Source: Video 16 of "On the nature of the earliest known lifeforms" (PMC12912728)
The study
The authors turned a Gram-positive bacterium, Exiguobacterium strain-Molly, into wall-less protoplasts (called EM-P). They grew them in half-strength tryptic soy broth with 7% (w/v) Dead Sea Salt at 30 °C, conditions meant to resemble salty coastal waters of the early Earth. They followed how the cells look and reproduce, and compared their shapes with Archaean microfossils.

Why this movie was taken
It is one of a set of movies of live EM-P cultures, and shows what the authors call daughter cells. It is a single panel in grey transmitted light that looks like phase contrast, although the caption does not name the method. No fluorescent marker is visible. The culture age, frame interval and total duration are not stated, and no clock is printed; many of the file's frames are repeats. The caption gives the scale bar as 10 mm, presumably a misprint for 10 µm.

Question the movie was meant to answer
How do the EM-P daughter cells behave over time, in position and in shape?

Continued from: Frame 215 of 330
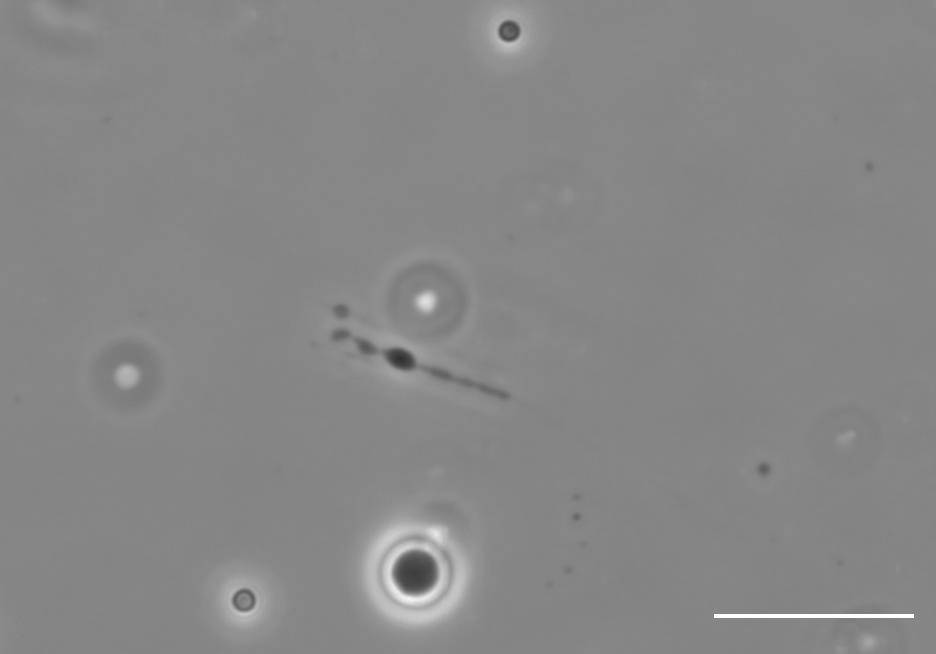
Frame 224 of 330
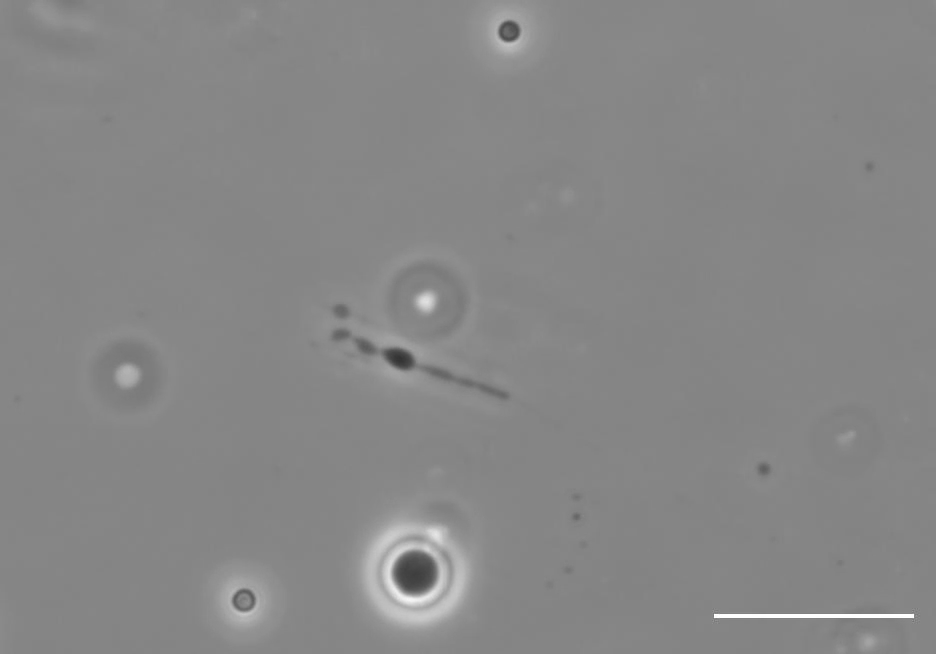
The pearled filament and its presumed daughters still neither divide, fuse nor separate: the paired beads and lone bead keep their spacing, and the round protoplasts and specks hold their places. The turned centre of the protoplast beyond the thread's tip has settled in its new orientation.

The dark swelling fluctuates slightly. Late in the interval it is about 0.06 µm longer along the filament and a little narrower, with its centre about 0.06 µm nearer the paired beads, while the large protoplast barely shifts. Its estimated volume stays the same, so its flexible, wall-less membrane is changing shape without contents leaving it. Although these displacements are smaller than the optics can resolve as detail, they exceed the scatter of the fixed cells. The thread's middle bulge looks a little paler than early in the movie, but its necks remain and no beads merge.

The faint line beyond the thread's tip is visible again, reaching roughly 2-3 µm and angling slightly off the thread. Its return supports the view that the earlier fading was not a broken tether.

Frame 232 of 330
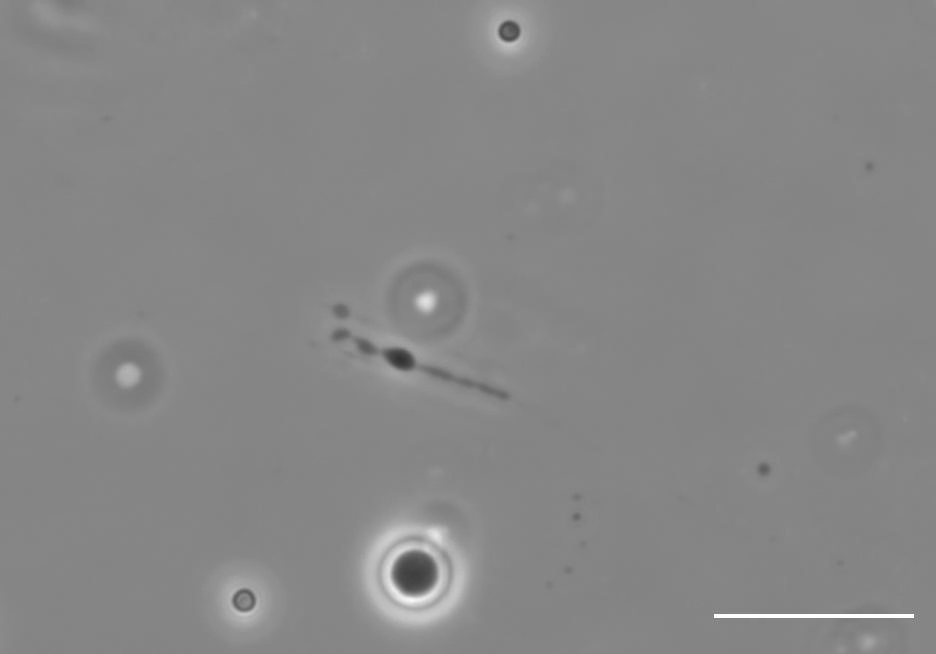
The pearled filament and its presumed daughters still neither divide, fuse nor separate: the paired beads, lone bead and thread keep their spacing, and the round protoplasts and row of specks hold their places.

The dark swelling's centre lies about 0.03 µm back toward the thread and its outline is shorter again by about 0.04 µm, undoing much of the shift I noted last time, and the thread's bulges look no more merged than before. That shift, and the slight lengthening with it, are best read as a passing membrane fluctuation, not as cytoplasm moving toward the beads. The faint line beyond the thread's tip remains just visible, so a very thin membrane tether is still possible, although its contrast here is too low to measure its length. With the real time unknown, the daughters' unchanged arrangement still does not show how long the beaded form lasts.

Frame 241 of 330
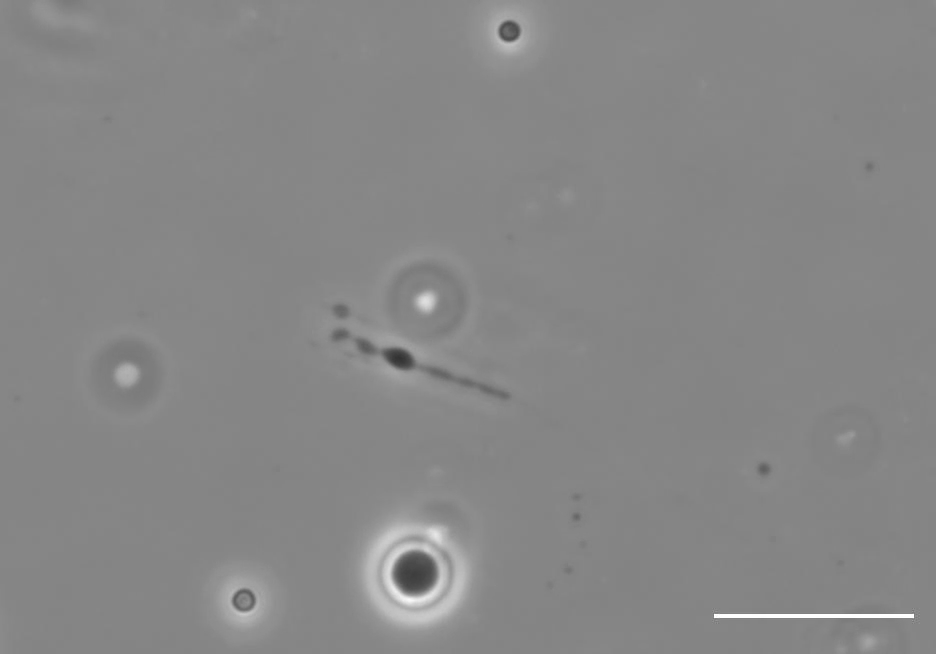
The pearled filament and its presumed daughters still neither divide, fuse nor separate: the paired beads and lone bead keep their spacing, the thread stays straight, and the large round protoplast and the specks do not move. The dark swelling is again about 0.05 µm longer and slightly narrower. A similar lengthening reversed last time, so its flexible membrane is probably fluctuating around one shape, without contents moving into the beads.

The out-of-focus protoplast off to the beaded side shifts away from the filament by just under 0.1 µm. This cell repeatedly edges out and back while its neighbours hold still, as a jittering cell would. A free cell a few micrometres wide would be expected to wander further than this within a second, and would not keep returning. The cell is therefore probably tethered or loosely stuck, with enough play to move by about 0.1 µm.

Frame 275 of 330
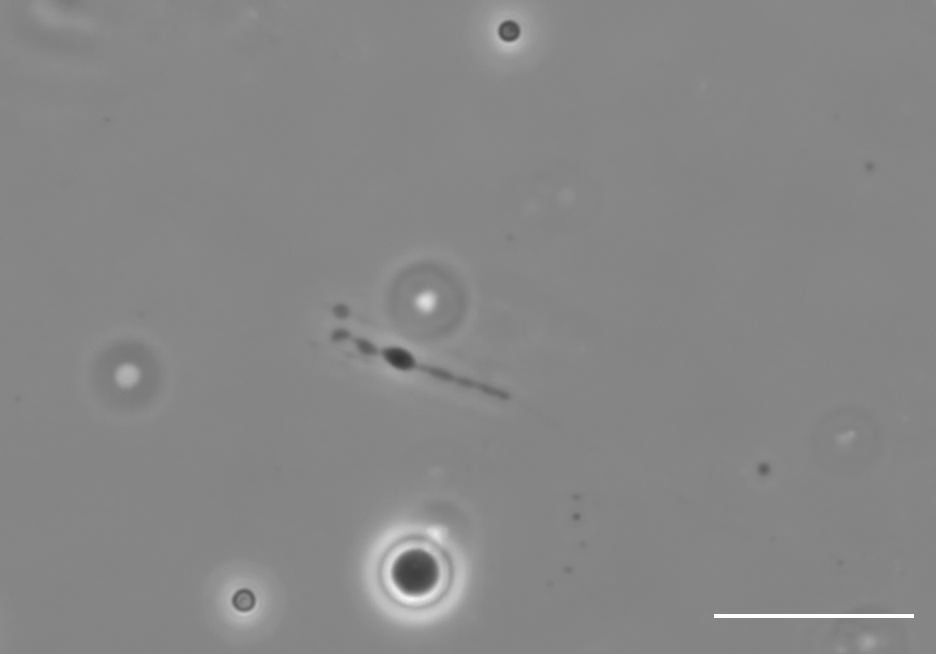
The pearled filament and its presumed daughters still neither divide, fuse nor separate. The paired beads, lone bead and thread keep their spacing, while the large round protoplast and the row of specks hold their places. The swelling varies by a few hundredths of a micrometre in length and position and ends much as it began, so the lengthening I noted last time did not progress, and nothing suggests cytoplasm was moving into the beads.

The out-of-focus protoplast off to the beaded side ends roughly 0.05 µm from where it was, partly back toward the filament and partly sideways. Once more it stays within a tight area instead of travelling, which fits thermal jitter of a loosely tethered cell. The daughters' neighbours therefore give no sign of flow or growth that would pull the filament apart. The daughters hold position over the time sampled, but that time is unknown and may be only seconds.

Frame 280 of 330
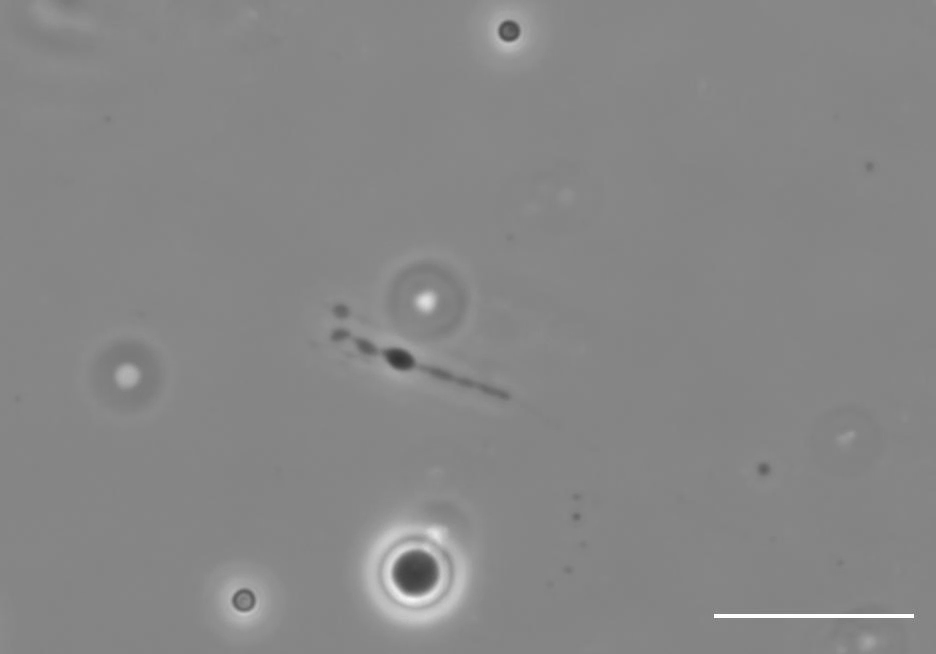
The pearled filament and its presumed daughters do not visibly change over this short interval. The swelling, paired beads, lone bead and thread keep their spacing, and no neck closes or opens. The out-of-focus protoplast off to the beaded side stays within the small range of its earlier shifts, so it adds no evidence of travel.

The outermost paired bead is slightly elongated and tilted away from the filament's line, and it keeps that tilt. A wall-less bead held only by a thin, flexible neck should be able to swivel and would tend to become rounder. Its fixed orientation would therefore fit adhesion to the glass, or a second tether too thin to resolve, but a brief real interval would leave it looking the same. The daughters hold position and shape here without showing whether they are joined or already separate.

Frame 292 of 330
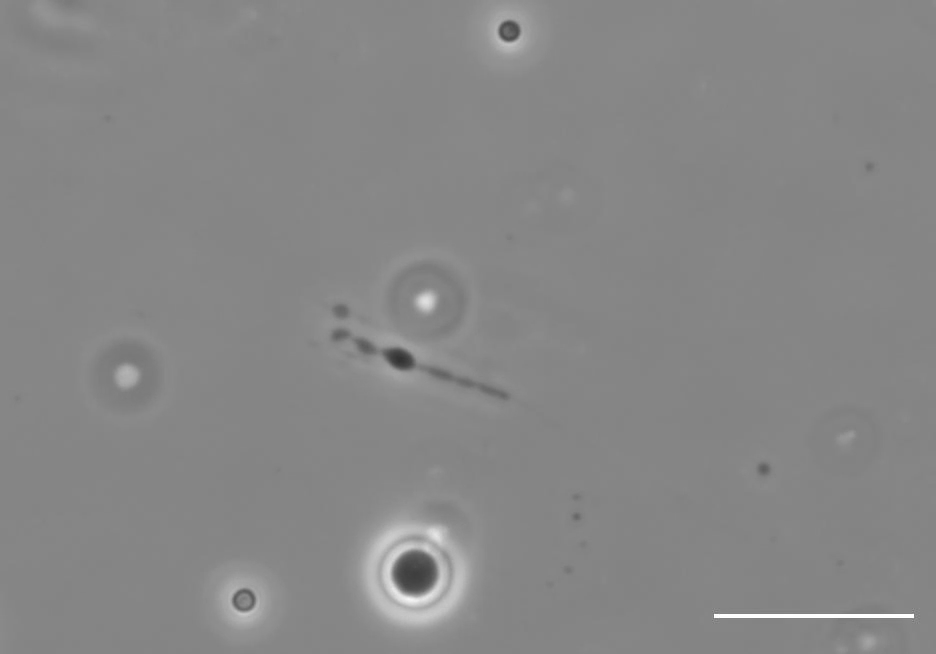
The pearled filament and its presumed daughters again neither divide, fuse nor separate: the swelling stays oval, the outermost paired bead keeps its tilt, and the lone bead remains about 1.2 µm from it, centre to centre. The out-of-focus protoplast off to the beaded side stays within its earlier small range, and the large round protoplast and the specks do not move.

Faint streaks also persist beside the paired beads, on the side away from the lone bead and roughly parallel to the filament. With the line from the lone bead, they could mean that several very thin membrane strands fan out at this end, which would help explain how neighbouring beads keep a fixed spacing. Diffraction beside the dense filament could produce similar streaks, so this remains a guess. With the real time unknown, the daughters' unchanged arrangement still does not show whether tethers, adhesion or brevity keeps them in place.

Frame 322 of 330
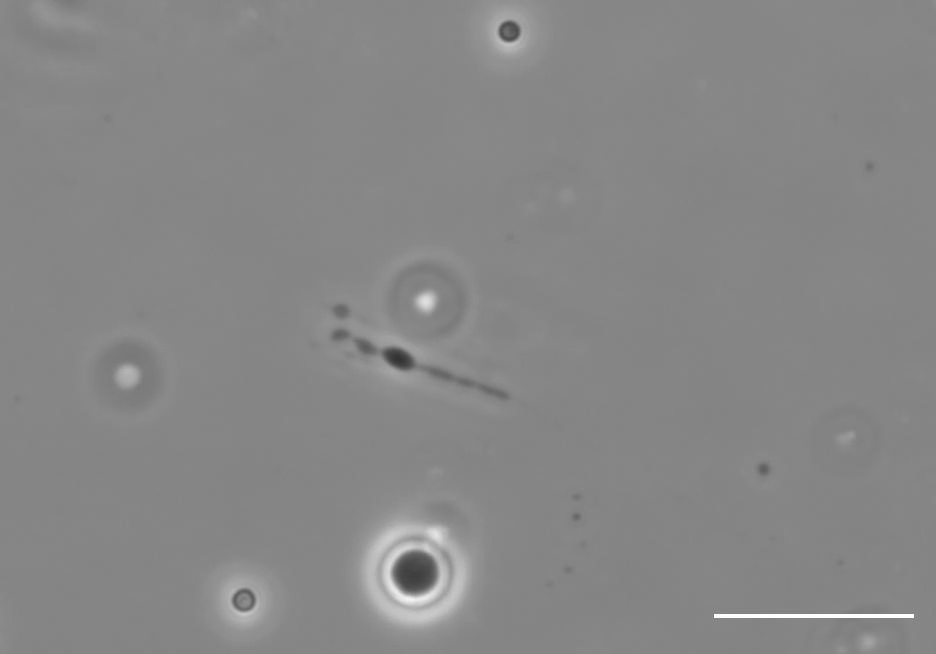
The pearled filament and its presumed daughters still neither divide, fuse nor separate. The paired beads and lone bead keep their sizes and spacing, the thread stays straight, and the round protoplasts and row of specks hold their places. The dark swelling is again about 0.08 µm longer, extending toward the paired beads, and slightly narrower, but its estimated volume does not fall and the beads do not grow. Because this lengthening has come and gone before, it is best read as a fluctuation of the flexible membrane, not cytoplasm moving into the beads. The faint line beyond the thread's tip weakens as it has before, with no recoil of the thread to suggest a broken tether.

Near the movie's end, the daughters have kept their position and overall form throughout the frames sampled. Pearling followed by neck closure remains a plausible way for them to form, but neither step is visible here. Other cells did move slightly while the daughters stayed still, so attachment is likely. With the total time unknown, their stillness cannot show whether the beaded form is a lasting state or a brief view of a slower division.

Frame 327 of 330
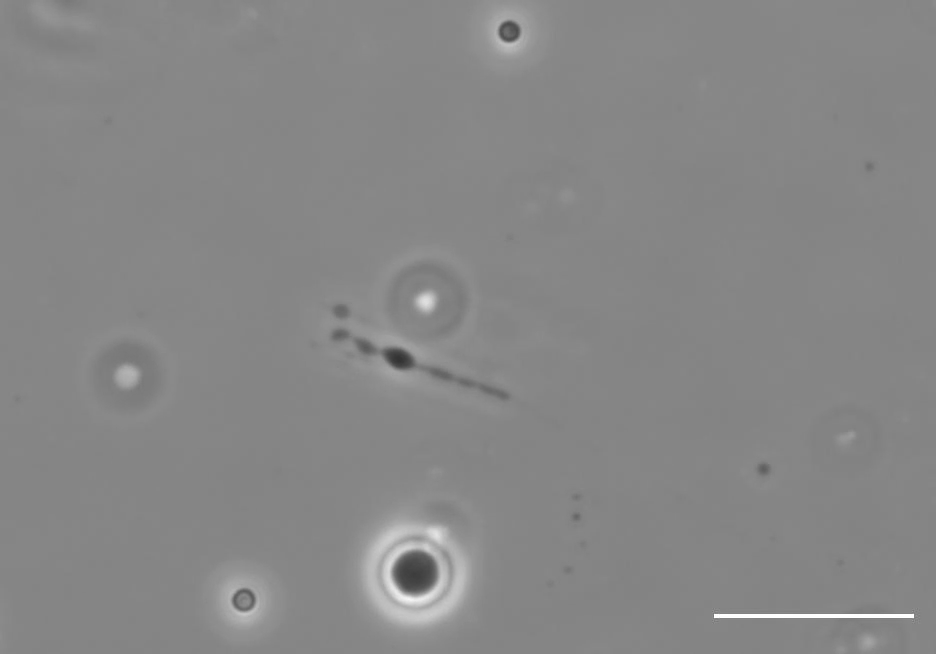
The pearled filament and its presumed daughters again neither divide, fuse nor separate: the beads, lone bead and thread keep their form and spacing, and the round protoplasts and row of specks stay put. The swelling is already shortening again after its last stretch.

The faint line beyond the thread's tip is clearer again, reaching nearly 3 µm, so its last weakening was contrast flicker, not a tether breaking. It angles off by roughly 10° from the thread. When the movie's images are averaged, it continues more faintly to about 5 µm, and after a gap further dashes lie on the same straight course. Diffraction from a straight filament should run parallel to it and fade smoothly, so a real, very thin membrane strand is the better explanation. Similar thin threads link daughters in another movie of these cultures. A taut strand bends only where something pulls sideways, so the thread's tip is probably stuck to the glass there, or the strand is a separate one meeting the tip.

The daughters therefore keep their position and overall form to nearly the movie's end, with the real time still unknown.

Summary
EM-P protoplasts have no wall to fix their shape, so membrane area, enclosed volume, tension and attachment must set it. EM-P is known to form daughters by filling membrane filaments with cytoplasm, beading them and breaking them up (PMC10963365). The central filament fits a pearled tube of this kind. From frame 1 it has a cytoplasm-rich oval swelling, two small beads on one side, a straight beaded thread about 5 µm long on the other, and a separate bead beside its end (sizes assume a 10 µm bar).

The filament keeps this arrangement through frame 327. I saw no neck close, bead fuse, daughter leave or cell lyse. The swelling fluctuates: it is about 5% longer and slightly narrower in frames 22-100 than in frames 190-232, then lengthens again near frame 322, with no measurable change in estimated volume. The in-focus round protoplasts and the specks hold still. Two out-of-focus cells do not: one jitters by up to about 0.1 µm, and the bright centre of another turns by about 25°, mostly between frames 168 and 215. The filament was already beaded at the start, so its formation was not seen. Real times are unknown.

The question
The movie answers the question partly. The presumed daughters stay in place and keep their overall shapes: frames 1, 100, 194, 241 and 327 show the same paired beads, lone bead, thread and row of specks, with no measurable growth, fusion or separation. Only small, reversible changes appear in the swelling. Time does pass: about 78 different images underlie the repeated frames, and other cells move. In another movie of these cultures with similar repeats, loose small bodies wander by micrometres over fewer images. The daughters and specks are therefore probably held by adhesion or thin tethers, although the movie cannot tell which and the image rate may differ. It also does not show whether the beads are joined or already separate, whether they are viable daughters, or how long the beaded form lasts.

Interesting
1. Unequal beads coexist with the larger swelling without draining into it (frames 1-327), and the swelling changes shape at constant estimated volume. The necks could be sealed or too narrow for flow, or adhesion could fix each bead. I am sure of the coexistence, not the cause. In Listeria L-forms, photobleaching showed cytoplasm passing along such strands (PMC5123018). Bleaching a cytoplasmic dye in one bead here and watching for recovery would test continuity.

2. A faint line leaves the thread's tip at about 10° to it. Averaging the images shows it throughout the movie, out to about 5 µm, with further dashes on the same course after a gap. It is probably a thin membrane strand that could anchor the filament; confidence is moderate for a real strand and low for anchoring. The lines near the beads run parallel to the filament and could be diffraction. A membrane dye with super-resolution imaging, or cutting the line with a laser and looking for recoil, would test this.

3. The two-lobed bright centre of the out-of-focus protoplast beyond the thread's tip holds one orientation to about frame 164, turns steadily to a new one by about frame 245, and stays there. I am confident that it turns, but not whether the whole cell swivels on a loose attachment or vesicles rearrange inside it. Timestamped imaging in its own focal plane, with a membrane dye, would distinguish these.

